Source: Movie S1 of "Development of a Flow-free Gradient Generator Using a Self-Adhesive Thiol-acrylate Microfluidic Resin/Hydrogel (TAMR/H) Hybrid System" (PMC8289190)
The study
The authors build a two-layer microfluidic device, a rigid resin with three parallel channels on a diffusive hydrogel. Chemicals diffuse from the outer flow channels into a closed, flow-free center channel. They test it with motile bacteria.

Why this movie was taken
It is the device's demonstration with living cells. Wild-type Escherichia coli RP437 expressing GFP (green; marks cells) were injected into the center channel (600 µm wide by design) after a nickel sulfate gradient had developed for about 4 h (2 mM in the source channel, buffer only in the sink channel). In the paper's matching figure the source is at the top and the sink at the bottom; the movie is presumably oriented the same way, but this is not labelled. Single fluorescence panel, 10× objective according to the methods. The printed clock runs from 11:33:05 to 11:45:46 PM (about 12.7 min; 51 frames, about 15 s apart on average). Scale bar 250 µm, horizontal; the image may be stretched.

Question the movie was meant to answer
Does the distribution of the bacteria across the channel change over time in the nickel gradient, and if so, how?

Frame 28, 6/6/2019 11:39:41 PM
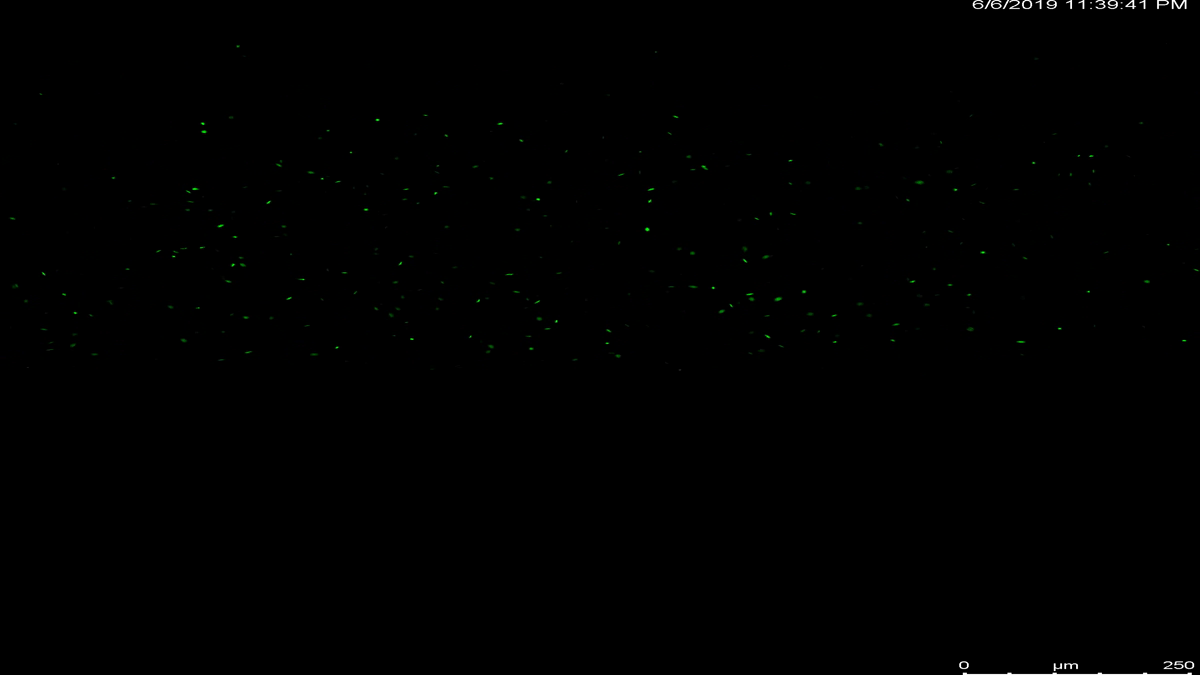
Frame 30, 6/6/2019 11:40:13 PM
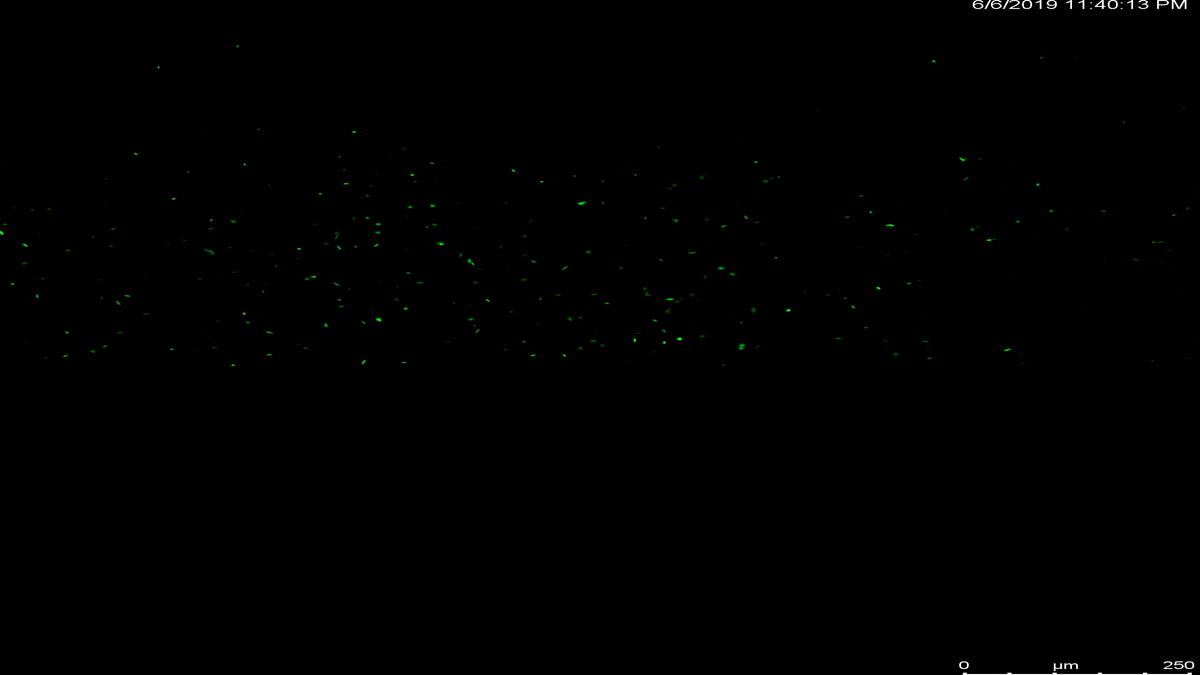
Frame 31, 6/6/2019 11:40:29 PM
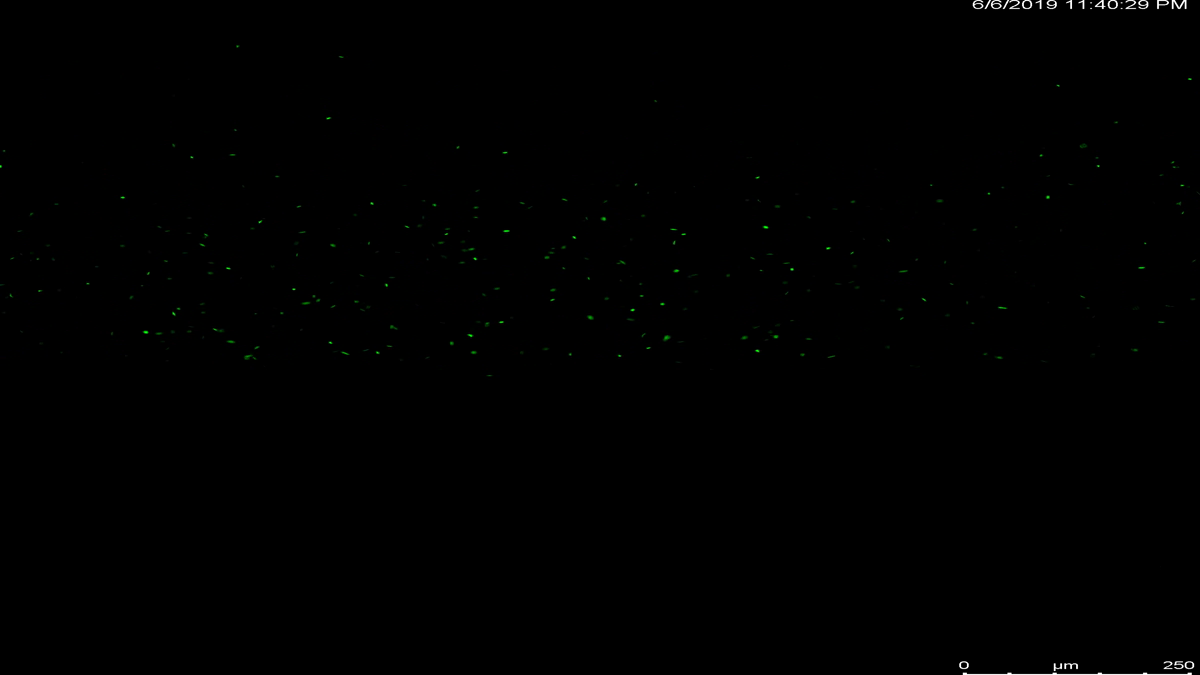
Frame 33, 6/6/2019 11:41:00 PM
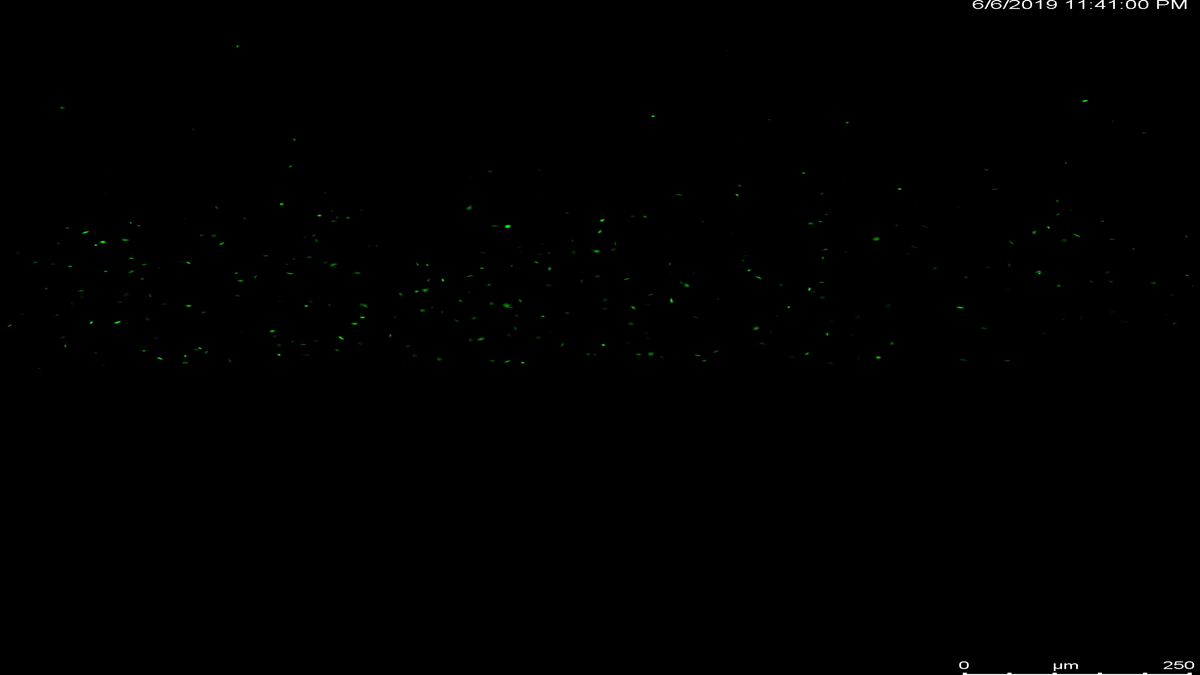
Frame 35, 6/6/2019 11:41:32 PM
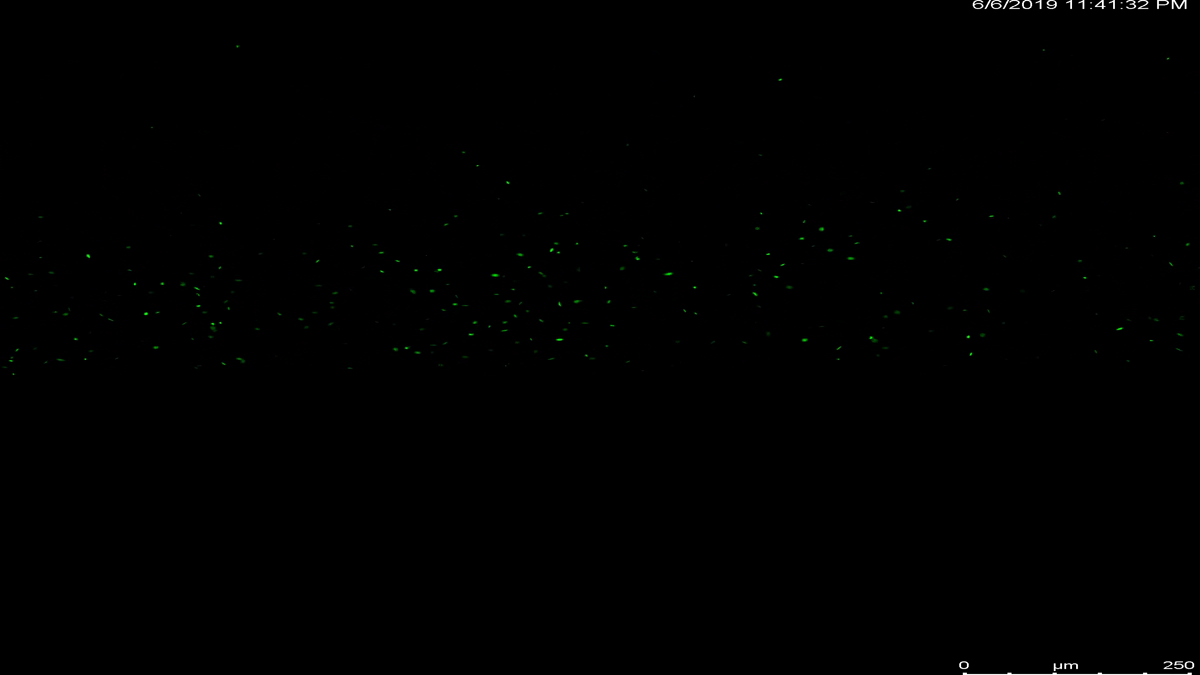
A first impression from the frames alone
Delayed, front-like retreat: about six minutes of near-even swimming, then a moving edge with a nearly flat crowd beyond it. Frames: cells stay spread from wall to wall until about 11:38:38. An emptied zone then opens at the presumed source wall and its edge moves across the channel, at about 1.3 µm/s at first, then about 0.9 µm/s, and it has nearly stopped by 11:44:10. Until about 11:42:35 the crowd beyond the edge is roughly even instead of rising toward the sink wall. Established: a steady gradient set up over hours should bias cells from the start and give a graded profile within a few minutes. Inference: cells may be tracking a nickel level that re-advances through the channel after injection diluted it, with a threshold-like response. If so, the retreating edge is a biological readout of nickel transport in the device. A threshold set by adaptation, slow cross-channel flow, or another gradient formed after injection (oxygen, pH) could also contribute.

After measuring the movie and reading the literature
Bacteria wait, then retreat behind a moving edge
In one movie of a chamber meant to hold a steady nickel gradient, swimming E. coli stay almost evenly spread for about six minutes and then clear the channel as a moving edge with a near-even crowd ahead of it, which suggests, but does not prove, that the repellent signal reaches them late and advances across the channel.

E. coli were injected into a channel meant to hold a stable nickel gradient. A steady gradient should bias swimmers from the start. This one movie shows something else.

For about six minutes the population hardly moves: mean position goes from 302±6 to 315±5 µm across 600 µm. Then the presumed source side empties, the top-sixth share falling from 0.10 to 0.02 within about two minutes, and an edge crosses at about 1.7, later 1.2 µm/s, before stalling 65-75 µm from the sink wall. The crowd ahead stays within about 25% of flat, with a modest sink-ward tilt midway, while its density more than doubles. Cell number holds until half the channel is empty, so cells moved; later, nearly half are lost, unexplained. Four of four lengthwise strips prefer a moving edge to a channel-wide strengthening bias. The first reader's observation is confirmed, with estimator-dependent speeds.

Three passive spots were followed as the edge passed, two drifting lengthwise and one stuck; none went with it. That speaks against cross-flow, on a small count. The two drifters show the fluid was not fully still.

The cause is untested. No nickel image, injection time or matching control movie exists. The endpoint controls, knockout cells and no nickel, show no redistribution, pointing to nickel sensing. Cells in buffer were injected after priming, so the channel's nickel was probably displaced, and with the paper's gel constants my model refills it over many minutes. That fits the reader's re-advance idea.

The direct test went against its simple form. Put into the cell fits, refill from the gel fails with ordinary sensing and works only with a Hill coefficient of about 21 or more. My model is also shallower than the paper's own gradients, so this steepness may be overstated. Free lateral nickel diffusion with ordinary sensing fits poorly too. What stands is that bias seems confined behind an advancing edge; whether a threshold, a slow graded signal, a wall leak or delayed cell responsiveness sets it is open.

The paper reports only start and end distributions (Figs 6, 7, S15-S17), and its dye tests (Figs 5, S13, S14) include no mock injection. The nearest paper opened, PMC11402855, describes an E. coli escape wave from nickel with the same undisturbed-then-emptied sequence. This is a new case of a known behaviour. What is left as new is the cross-channel view and a possible caution that loading cells may disturb a pre-formed gradient. A mock injection with dye would settle it.

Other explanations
1. Steady gradient acting from the start, or a uniform bias that strengthens (12%). For: same end state; small early drift of about 13 µm. Against: edge model better by over 500 AIC units overall and in 4 of 4 strips.

2. Cells unresponsive at first, from adaptation or recovery after handling (13%). For: explains the delay without any nickel dilution. Against: cells change position between frames from the start (persistence 0.036 vs 0.024 by chance), and recovery alone gives a late uniform bias. Recovery in a strongly non-uniform gradient was not modelled. Swimming speed cannot be measured at 16 s spacing.

3. Late source-side entry: a leak, wall gap or change in source flow (included in the best explanation, not separable). For: a square-root edge starting near 345-355 s fits as well as any. Against: ordinary sensing of freely diffusing nickel fits poorly; no direct evidence.

4. Oxygen or pH gradient formed after sealing (8%). Against: no significant shift without nickel or in the knockout (Fig 7), endpoints only.

5. Cross-channel flow (3%). Against: 3 of 3 passive tracks followed across the edge did not move with it, but that is a small number. Lengthwise drift of 0.3-0.9 µm/s in the two free spots shows that the fluid there was not fully still; how this affects nickel arrival is untested.

6. Death, bleaching or focus loss (2% for the front). Against: count conserved to frame 35. The late loss of nearly half the cells is unexplained.

7. Frame-order or display artefact (under 2%): clock monotonic.

The remainder (about 5%) is left for causes not listed.

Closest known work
NEAREST, opened: PMC11402855. E. coli escaping a 250 mM nickel nitrate source form a wave; at a fixed point 5.7 mm away, cell number stays at baseline until about 630 s, rises to about four times baseline as a peak, then drops to near zero. Same: nickel, off-equilibrium gradient, undisturbed cells until the signal arrives, then an emptied zone. Different: far stronger nickel, open-ended diffusion, one viewing point, a peak. LEFT AS NEW: the whole channel width seen at once, a near-flat crowd ahead of the edge, and its occurrence in a device presented as holding a pre-formed gradient.

Source paper PMC8289190, opened: endpoints only.

Abstracts only: PMC4157422 (Tar mediates nickel repulsion); PMC11149930 and PMC13078776 (E. coli taxis in microfluidics), no delayed repellent edge mentioned. Searches on gradient loss at cell loading returned no matching paper, which is weak evidence of absence.

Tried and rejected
Free-slope edge fit unstable early and at frames 41-51; replaced by a flat-plateau fit. Fits with free cell diffusion ran to about 4900 µm²/s; diffusion then fixed at 150 and 300. Edge-versus-time fits ranked differently by estimator, so no growth law is claimed. My earlier statement that nickel entry from the source wall fits better is withdrawn: it was not modelled with a real wall gap, and simple lateral diffusion with ordinary sensing fits poorly. Refill-driven sensing fits failed except with a steep threshold. Linked tracks inside the dense crowd, and one n=8 track matching the shuffled maximum, were not used; a spot stuck at 202 µm was first linked after the edge passed, so it is no test. Pair-displacement histograms gave no clear early flow, but fast early flow would be missed.

